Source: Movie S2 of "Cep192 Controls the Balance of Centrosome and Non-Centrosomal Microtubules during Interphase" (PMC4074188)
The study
The authors use siRNA to deplete Cep192, a protein of the centrosome (the cell's main microtubule-organizing centre), from cultured human cells, and examine what it does in interphase, when cells are not dividing.

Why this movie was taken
It is the knockdown half of a pair; Movie S1 shows a cell given control siRNA. The cell is a living interphase U2OS (human osteosarcoma) cell expressing EB1-GFP and treated with Cep192 siRNA, filmed after 72 hours of treatment. EB1-GFP binds selectively to the plus-ends of polymerizing microtubules, so each growing end appears as a bright, comet-like spot moving through the cytoplasm. There is one grayscale panel showing only EB1-GFP; the centrosome is not separately marked. Imaging was by spinning-disk confocal microscopy, with confocal images displayed as maximum-intensity projections. The methods give one frame every 3 s for three minutes, which fits the 61 frames here. No clock or scale bar is printed.

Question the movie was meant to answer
In a cell treated with Cep192 siRNA, where do growing microtubule ends appear, in which directions do they move, and how are they arranged across the cell?

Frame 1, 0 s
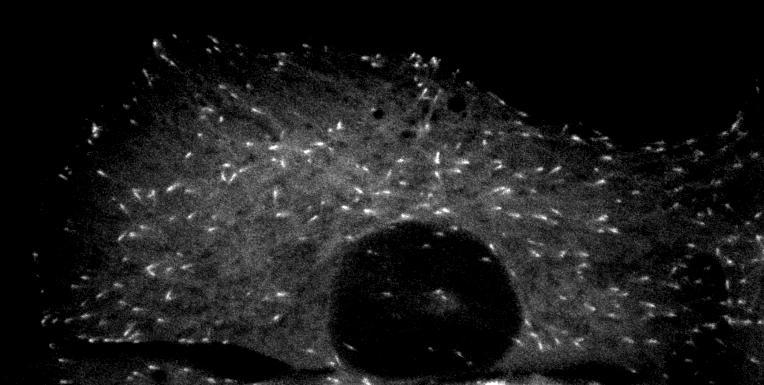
In this interphase U2OS cell, tubulin adds to microtubule plus-ends and EB1-GFP binds the freshly assembled, nucleotide-capped lattice there, falling off as it matures. Each short streak is therefore a growing end, while shrinking or paused microtubules are mostly invisible. Unbound EB1-GFP gives the cytoplasmic haze and is largely excluded from the nucleus, so the few comets over the nucleus probably lie above or beneath it, flattened in by the projection.

In many cultured cells, γ-tubulin complexes at the centrosome nucleate microtubules, so growing ends radiate from one point beside the nucleus; the Golgi and other sites also contribute. Cep192 helps recruit pericentriolar material and is well established in building mitotic centrosomes. The experiment asks whether interphase arrays need it too.

After 72 h of siRNA the cell is still polymerizing many microtubules: comets occupy the perinuclear cytoplasm, the broad lamella and the cell margin, where some cluster. I see no obvious single aster near the nucleus. Neighbouring comets often lie at differing angles, although many flanking the nucleus run roughly along the cell's length. A small bright group over the nucleus could be a centrosome or just overlapping comets. One frame cannot give direction or birthplace, nor show how complete the depletion is.

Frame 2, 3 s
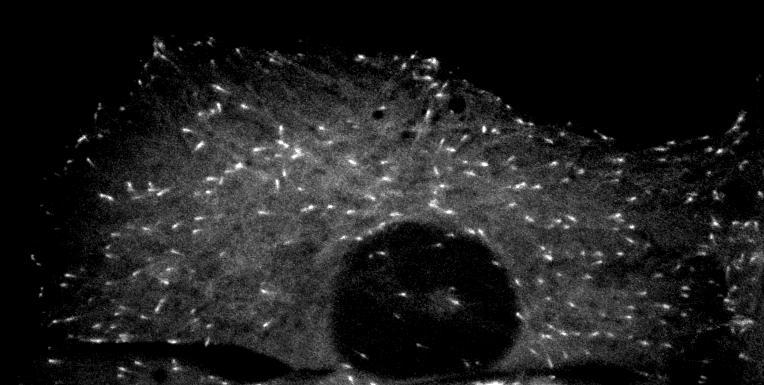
Over these 3 s the microtubules keep elongating, and the first directions can be read. Beside the nucleus, toward the narrower arm of the cell, a group of neighbouring comets shifts by about the same amount, each advancing roughly a comet length or more away from the nucleus, so plus-ends here probably share one outward polarity. On the opposite flank several comets seem to advance toward the other margin, though matches there are less certain at this spacing. A comet hugging the nuclear edge appears to follow its curve, as if its microtubule bends around the nucleus.

Outward polarity does not require one organizing centre: scattered or Golgi-based nucleation could produce it if microtubules are guided along the cell's length. Over the nucleus, a comet now lies just beyond the earlier bright group while a faint haze stays put. That might be a stationary nucleating body, but one displaced comet cannot show it. Comets remain abundant, so overall growth looks unchanged.

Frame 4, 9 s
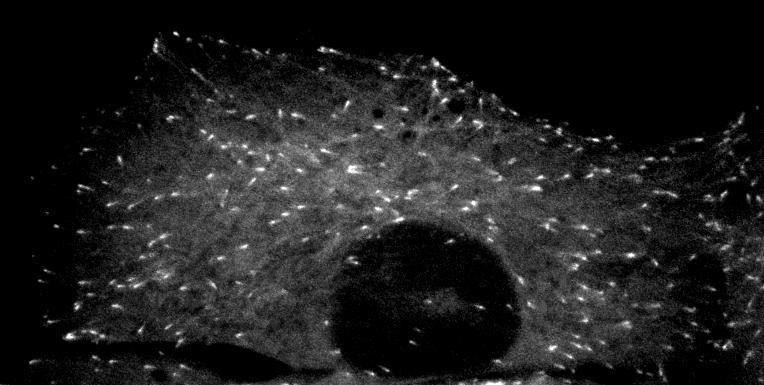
The microtubules keep growing outward, and three consecutive positions now make the directions firmer. On the narrow-arm side of the nucleus, comets advance in similar steps away from it. Two follow one another along the curved nuclear edge, supporting growth guided around the nucleus, perhaps by a shared bundle.

Over the nucleus, one comet moves toward the stationary haze while another moves away on its far side, both heading toward the narrow arm. Plus-ends should diverge from an active nucleating body, so this pattern weakens my earlier suggestion that the haze marks one; these microtubules probably just pass above or beneath the nucleus.

In the broad lamella, the comets crowded at mixed angles at 3 s have spread out by 9 s, so that crowding was probably a chance crossing of growing ends rather than a fixed aster. Some comets near the opposite margin move outward, but crossing paths leave their origins unresolved. The array can thus be largely outward-directed without an evident focus so far.

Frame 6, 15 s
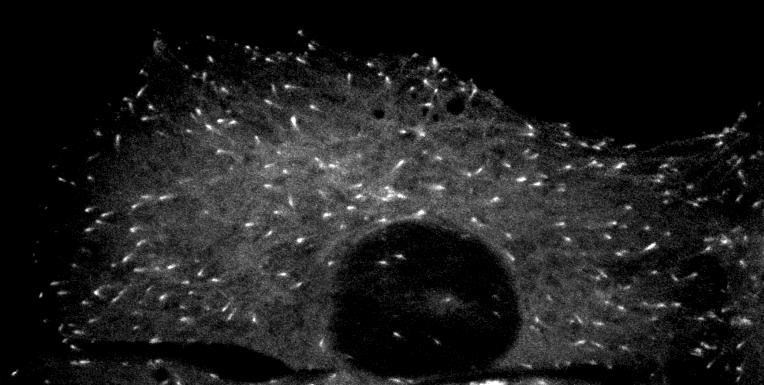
The narrow-arm microtubules are polymerizing persistently. One bright comet can be followed through three frames beyond the nucleus, taking near-equal steps outward while its path bends slightly, and several neighbours keep the same polarity. These ends show no clear pause or catastrophe (switch to shrinkage) in this interval. Another comet continues around the nuclear edge, again following its curve.

Not all growth is radial: in the outer lamella, one comet seems to climb nearly parallel to the margin, probably because its microtubule is bent or guided by the cortex.

Over the nucleus, the comet that was approaching the haze now appears to have reached it, which still fits passage better than birth there. Comets gather again in the cytoplasm just beside the nucleus, where they were also dense at 9 s. Golgi-associated nucleation, a residual centrosome or simply converging tracks could explain this; I cannot see ends clearly diverging from one point.

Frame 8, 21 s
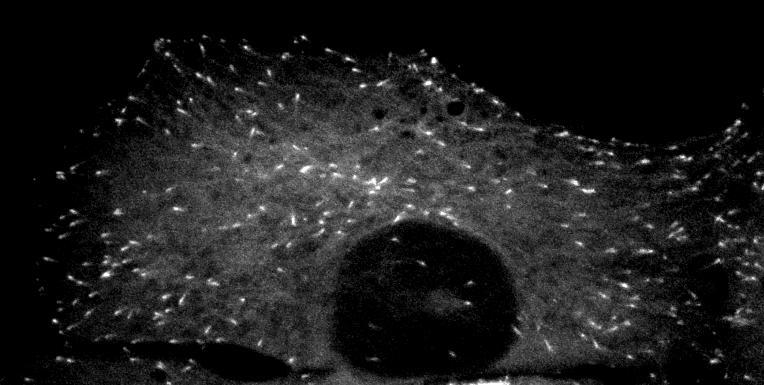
The microtubules now show growth in opposing directions around the comet-dense cytoplasm beside the nucleus. On the lamella side of this zone, one comet advances at each frame toward the outer margin; nearer the nucleus, another moves the opposite way, each with its faint tail pointing back toward the zone.

Meanwhile the zone stays crowded in roughly the same place while its individual comets rearrange. Several can be followed into it by 21 s: one armward from the lamella side, one lamellaward from the arm side, and two obliquely from beside the nucleus. Crossing traffic therefore accounts for much of the crowding. Other ends first become traceable inside the zone, so local nucleation is not excluded. The crowding forms a band rather than a point, which could reflect a Golgi ribbon, although a residual centrosome within it remains possible; no comet's birth is clearly resolved.

Over the nucleus, the comet that reached the haze has emerged beyond it toward the narrow arm while the haze stays put, confirming passage. Near the nucleus's narrow-arm edge, another end grows outward.

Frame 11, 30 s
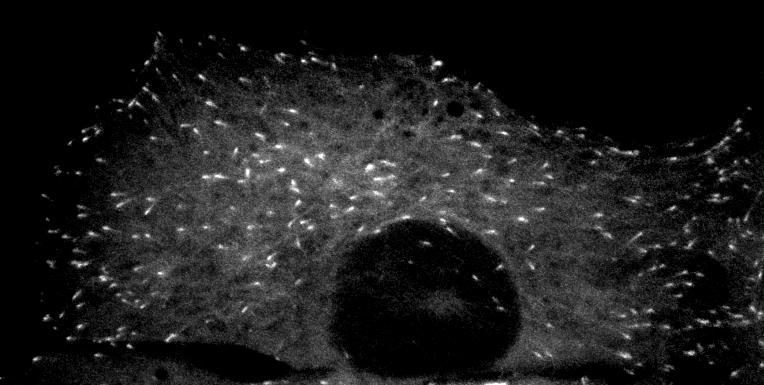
The microtubules entering the narrow arm keep polymerizing steadily and share tracks. Several growing ends advance in single file along one line from 21 to 30 s, all away from the nucleus, which fits successive growth along a common bundle. Along the arm's concave margin another end runs parallel to the edge, probably guided by cortical actin. Over the nucleus, several more ends also travel toward the arm, passing the haze without diverging from it.

In the comet-rich zone beside the nucleus, a compact group of ends persists near the nucleus while its comets change, whereas the lamella-side part of the band has loosened and scattered. Some members grow armward from the group's lamella side along the cell's long axis, and one can be followed in obliquely from the cytoplasm beside the nucleus. Passing traffic thus supplies at least part of the group, without a fan from one point. Members without a traceable past leave room for local nucleation; a bundle, Golgi membrane or residual centrosome all remain possible, and no single birth point is resolved.

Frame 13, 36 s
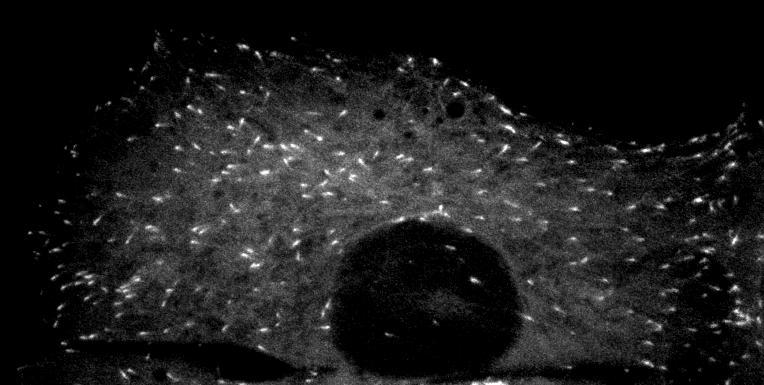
The microtubules in the comet-rich zone are growing on crossing tracks. On its lamella side, two neighbouring ends advance in near-equal steps from 30 to 36 s across the cell's long axis toward the free margin, while another nearby grows obliquely toward the lamella's outer edge. All three lead away from the nucleus, but along different paths.

The compact group beside the nucleus has meanwhile loosened: at least one of its members carries on toward the narrow arm in near-equal steps from 30 to 36 s, and by 36 s the densest comets lie farther toward the lamella at mixed angles. Transient convergence of passing ends explains this well. Dispersed or Golgi-associated nucleation remains possible, since a broad, changing zone need not have a single source, and no birth is resolved.

Comets continue to line the arm's concave margin, consistent with growth guided along the cortex, and remain abundant across the cell, so polymerization continues without an evident single aster.

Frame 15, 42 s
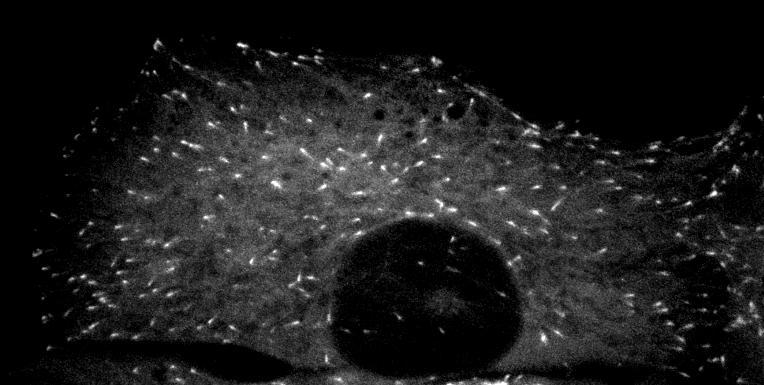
The growing microtubules in the lamella are converging briefly and then separating, which argues against a new organizing centre there. Several comets between the nucleus and the outer margin come together as a small star at 39 s, yet by 42 s only separate ends remain near that spot. An active nucleating site should keep emitting ends outward, so this was probably a crossing; a short burst of nucleation cannot be excluded. A similar star beside the nucleus at 42 s needs the same test.

Closer to the comet-rich zone, two side-by-side ends advance toward the outer margin in near-equal steps and close up into what looks like one brighter spot, showing how overlap can mimic a cluster. Farther out, ends lined up along one oblique track also move outward, probably on a shared bundle.

Over the nucleus, comets keep changing around the stationary haze without diverging from it. Growth remains abundant and mostly outward in the lamella, still without a resolved common origin.

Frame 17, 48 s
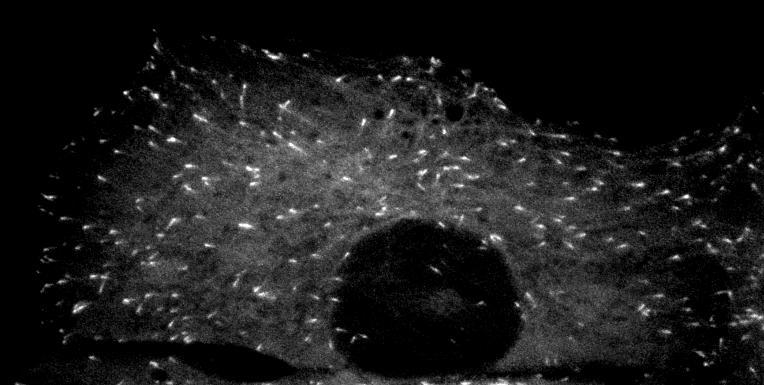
The microtubules have crowded the cytoplasm between the nucleus and the free margin, and their ends are growing through it in different directions. Two or three follow successive positions toward the narrow arm, having entered from the lamella side. By contrast, one end starting near the nuclear edge grows obliquely outward toward the lamella in near-equal steps. The crowd is therefore at least partly crossing traffic. Several ends present at 45–48 s lack a clear earlier partner, so local nucleation, or rescue of shrinking microtubules, may also contribute; I cannot place a birth.

Another end grows from over the nucleus across its edge into this cytoplasm, nearly perpendicular to the arm-directed traffic, while a neighbour follows the nuclear curve. The first is probably a microtubule passing above or below the nucleus, and its path does not clearly trace back to the haze.

The star beside the nucleus at 42 s has not stayed put; a similar group lies farther toward the margin by 48 s, which argues against a fixed nucleating site.

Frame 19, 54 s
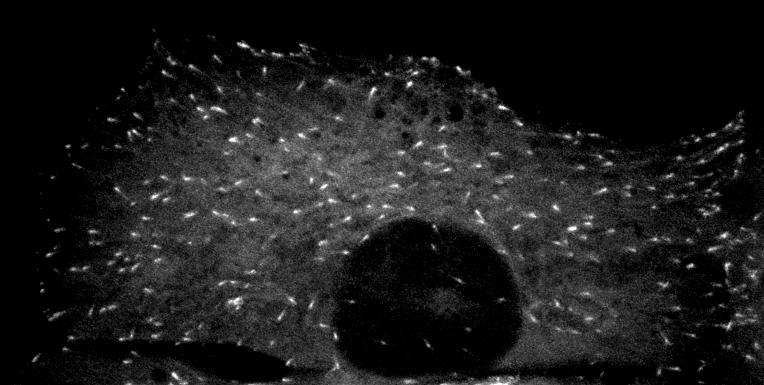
In the broad lamella the microtubules are growing mostly outward, along several nearly parallel tracks. One bright end advances toward the margin in near-equal steps from 48 to 54 s, with more ends strung out behind it by 54 s, which suggests a shared bundle or guiding track. Nearer the margin, two ends with long tails trailing inward move outward side by side. This common polarity does not need a nearby aster: I can't trace these tracks back to one point.

The crowd between the nucleus and the free margin has thinned by 54 s, and the bright star-like groupings beside the nucleus again change place between frames, supporting crossing traffic over a fixed nucleating site.

At the far corner of the narrow arm, ends now line curved, roughly parallel paths toward the tip, probably guided by cortical actin. Over the nucleus, one end passes alongside the haze toward the arm. Two others follow one another the other way, growing up from over the nucleus toward the cytoplasm on its free-margin side, tails trailing behind. Polarity there is therefore mixed, as expected if separate microtubules pass above or below the nucleus.

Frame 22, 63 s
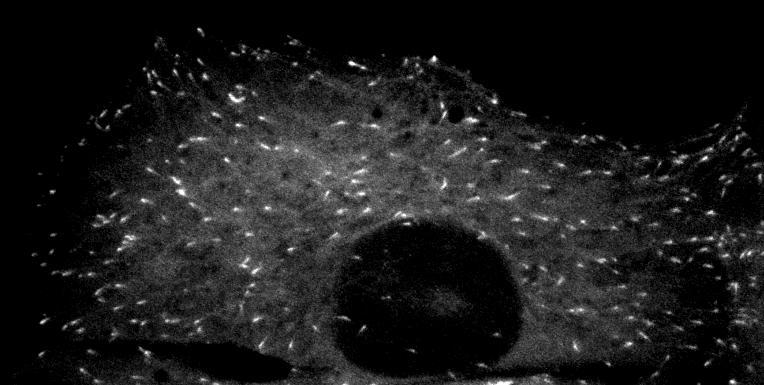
In the broad lamella, several microtubules are polymerizing one behind another along a shared curved path. Four ends strung along it between 54 and 63 s advance toward the outer margin, and the rear one first moves nearly straight outward, then turns obliquely where those ahead had turned. This strengthens the case for a common bundle or guiding track: the ends keep one polarity while the path bends, so the direction of a single comet need not point back to its birthplace. Nearby, two ends grow outward side by side from 54 to 60 s.

At the outer corner of the lamella, hooked and arc-shaped comets appear by 60–63 s, probably because growing microtubules buckle or turn against the cortex, though overlapping ends could look similar.

A starlike crossing between the nucleus and the free margin at 57 s has dispersed by 60 s, again without sustained emission. Comets over the nucleus change around the stationary haze. Growth therefore remains abundant and mostly outward in the lamella, with no resolved central source.

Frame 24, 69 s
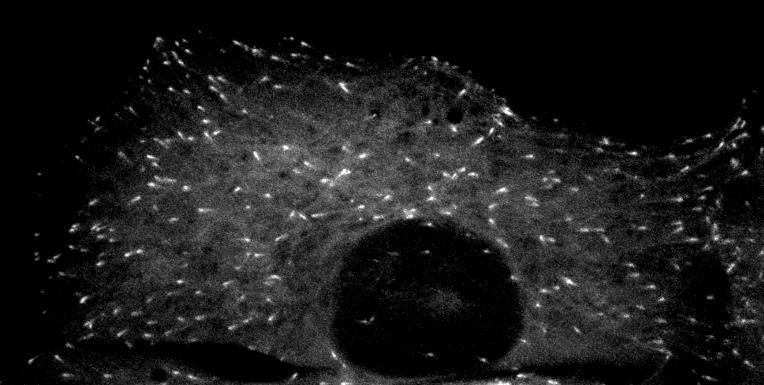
The microtubules that seemed to share one bent path in the lamella are now parting. The leading end keeps growing obliquely outward in near-equal steps from 63 to 69 s, a brighter one behind it heads more directly for the outer margin, and the rear end runs almost straight outward without taking the bend. My 63 s case for a common bundle was therefore too strong: these are probably separate microtubules of the same polarity whose tracks came close, though part of the route may be shared. The arc-shaped comet near the outer corner has also given way to separate ends by 66 s, so overlap explains it better than buckling.

Between the nucleus and the free margin, two bright groupings stand out. The one nearer the lamella shifts by about one growth step from 66 to 69 s, as growing ends would. The other, beside the nuclear edge, lies in nearly the same place in both frames; it could be a nucleating spot or another crossing, and I cannot see ends emerging from it. Over the nucleus, the haze remains stationary. Growth stays abundant and outward in the lamella, with no resolved single source.

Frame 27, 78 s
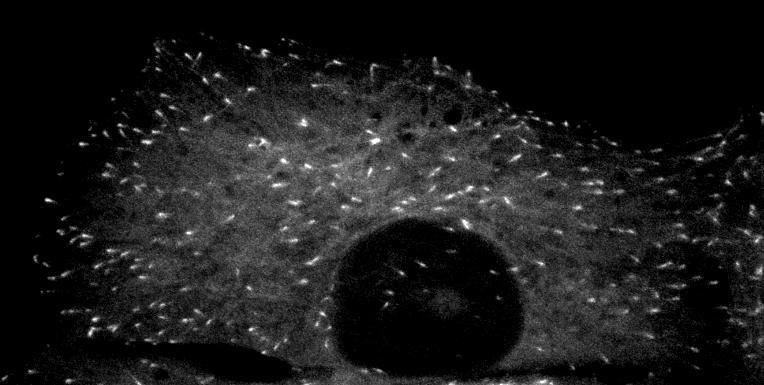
The microtubules are passing through both bright groupings that lay between the nucleus and the free margin at 69 s, so neither behaves as a fixed nucleating spot. The one nearer the lamella advances toward the margin in near-equal steps through 78 s, as one or a few closely spaced growing ends would. The other breaks up by 72 s: one end heads obliquely toward the arm, another the opposite way, toward the lamella. That divergence could follow a brief local nucleation, but crossing tracks explain it equally well, and no further ends stream from the spot.

Near the vacuole-like dark bodies, one end grows obliquely inward from 69 to 75 s, so polarity here is mixed. At the nearby free margin, arriving ends crowd at 72 s, then line up along the edge toward the arm, probably deflected by the cortex.

Beside the nucleus, several ends grow armward in a slanting row by 78 s, fitting aligned or bundled tracks. Growth remains abundant, without a resolved single source.

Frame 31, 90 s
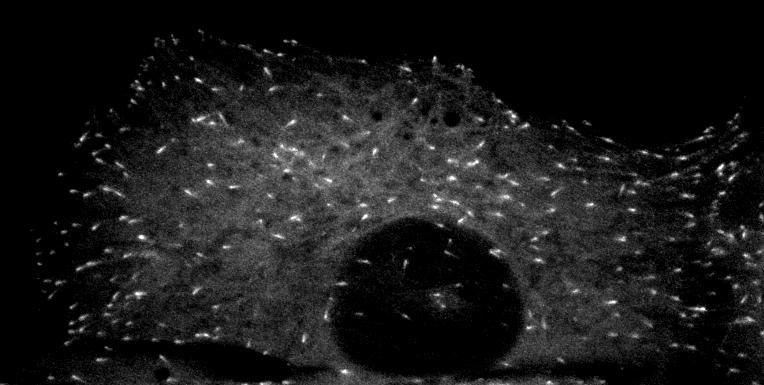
The microtubules in the lamella keep growing outward along neighbouring routes, and the comet group on the lamella side of the comet-rich zone appears to be fed by arriving ends. A loose file of ends heads for the outer margin at 81 s, then separates onto at least two paths by 87 s, so the routes are shared only in part. Behind it, ends enter the crowd from the nuclear side and move outward through it from 81 to 90 s, which explains its persistence without births there. Closer to the nucleus, one end advances obliquely outward in near-equal steps from 78 to 90 s, without visible pause or catastrophe.

Over the nucleus, one or two ends approach the haze from the lamella side. They probably account for its brighter, spotted look at 90 s, so arrival fits better than a burst of nucleation. Growth remains abundant, still without a resolved common source.

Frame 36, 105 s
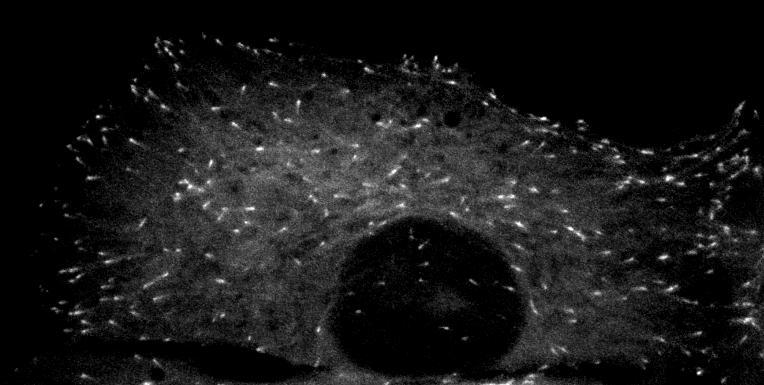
The microtubules entering the narrow arm are growing very persistently. Two separate ends can each be followed in all six frames from 90 to 105 s, advancing toward the arm's far end in fairly similar steps on smooth, nearly parallel paths, with no visible pause or catastrophe. Other ends in the arm share this polarity, so its array is well aligned without needing a nearby aster. At the far end, growing ends crowd along the borders of comet-poor patches and point more steeply, probably because membrane, adhesions or cortex deflects them; some may belong to a neighbouring cell.

Beside the nucleus, ends crowd along its edge at 96–99 s and have spread out by 105 s, again fitting convergence. A loose group in the lamella lies in roughly the same place from 99 to 105 s, but its members rearrange and no births are resolved.

Over the nucleus, the haze loses its spotted look by 96 s without emitting a stream of ends, supporting passage.

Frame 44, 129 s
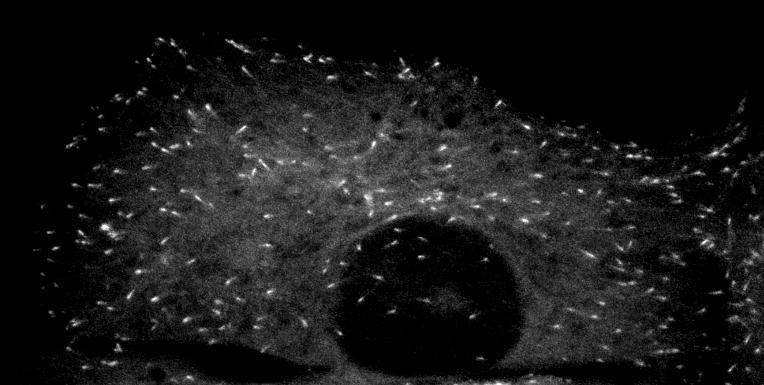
The microtubules of the narrow arm keep growing away from the nucleus, and at least one reaches well into the comet-poor patch at the arm's far end. Its growing end can be followed from 114 to 129 s in near-equal steps with no visible pause. My 105 s suggestion that ends are deflected at the patch border is therefore too general: the patch may simply hold few microtubules. Beyond it, ends line a steep, almost straight border nearly perpendicular to the arm's traffic, possibly a neighbouring cell's edge.

Beside the nucleus, growing ends form a row along the nuclear edge from 114 to 126 s, and a compact group remains there at 129 s. This sustained row suits aligned tracks curving past the nucleus, perhaps with Golgi-associated nucleation; within the row comets are too close to match reliably, and no fan spreads from one point. On the arm-facing flank of the nucleus one end clearly grows back around the curve, away from the arm, from 117 to 123 s, so tracks hugging the nucleus have mixed polarity.

The loose lamella group seen at 105 s has scattered by 108 s, again favouring convergence. Over the nucleus, comets change while the haze stays put without an outward stream.

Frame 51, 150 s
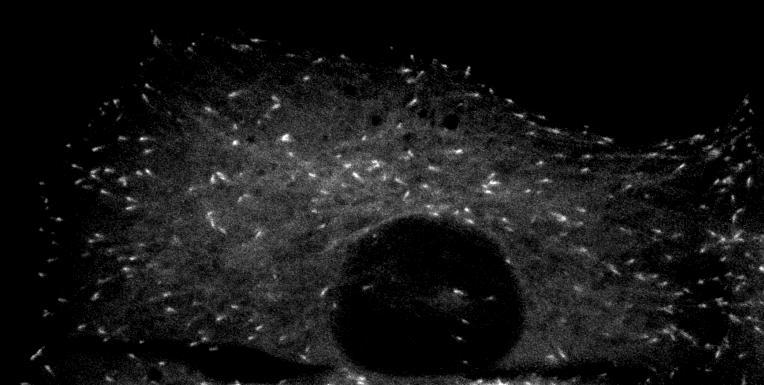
In the lamella the microtubules are not all radial: one end grows almost at right angles to the outward traffic. From 135 to 150 s it moves steadily from the free-margin side toward the opposite side of the cell, its tail trailing behind, and a second end nearer the nucleus probably does the same from 138 to 147 s. Such crosswise growth is hard to explain by one source beside the nucleus unless these microtubules bend sharply; dispersed nucleation is an alternative.

Most neighbours still grow outward. A bright clump near the outer margin advances between 129 and 135 s, so it is closely spaced ends, not a nucleating body.

Beside the nucleus, the compact group at 129 s has given way to ends strung along the nuclear edge by 135 s. A faint continuous line there by 150 s is probably a bundle weakly labelled by EB1-GFP along its lattice, supporting guided growth. Over the nucleus, the haze turns spotted after an end approaches it from the lamella side, again without an outward stream.

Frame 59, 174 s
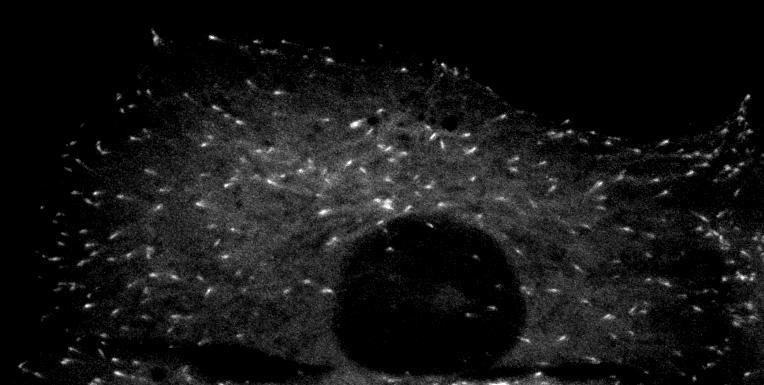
The microtubules entering the narrow arm are still polymerizing outward on shared, curved routes. From 171 to 174 s two ends follow one another along an oblique path near the base of the arm, the rear one advancing toward where its leader had just been, while a third grows outward farther along. Beside the concave margin, a faint straight line with comets on it persists throughout the interval. It is probably a microtubule bundle weakly decorated by EB1-GFP, which would explain the stable alignment there without a nearby aster.

Beside the nucleus, growing ends again form a row along its edge by 171 s, and at 174 s part of it appears as a compact bright group. One bright end lies on the lamella side of that group, so opposing growth or local nucleation is possible. The matches are uncertain and no birth is resolved, so convergence on aligned tracks explains it equally well.

Over the nucleus, comets change while the haze stays put without an outward stream. Growth remains abundant, with no evident single source.

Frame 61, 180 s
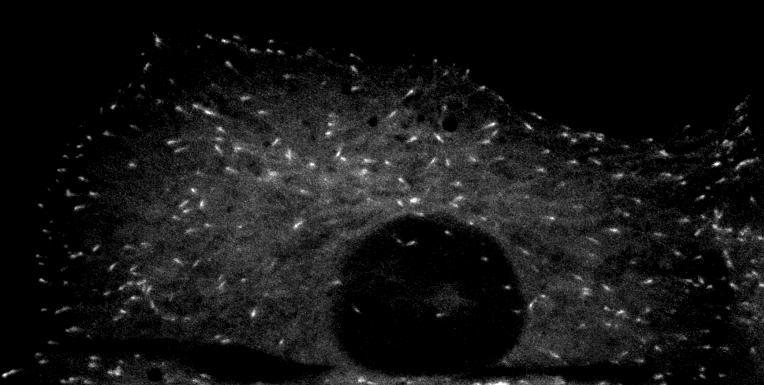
The microtubules beside the nucleus are growing in opposite directions along tracks that follow its edge. The bright group of 174 s loosens at 177 s, and its main bright spot shifts armward in similar steps through 180 s, so it is probably closely spaced growing ends, not a fixed nucleating body. The end on its lamella side moves steadily away toward the lamella, which makes the opposing growth I suspected at 174 s real. Near a vacuole-like body, one end likewise grows toward the free margin while a neighbouring bright spot moves lamellaward and resolves into separate ends. Crossing, mixed-polarity tracks or local nucleation could each explain this; no birth is resolved. Over the nucleus, two ends approach each other while the haze stays put.

Across three minutes this cell kept polymerizing abundantly, mostly outward near its margins and with mixed polarity centrally, without an identifiable persistent aster. In the paired control cell one bright, stationary focus at the nuclear edge keeps sending ends out in many directions, so the missing focus here fits loss of a dominant centrosomal source. Dispersed or Golgi-associated nucleation could sustain this array; one cell per condition and no centrosome marker leave the attribution to Cep192 provisional.

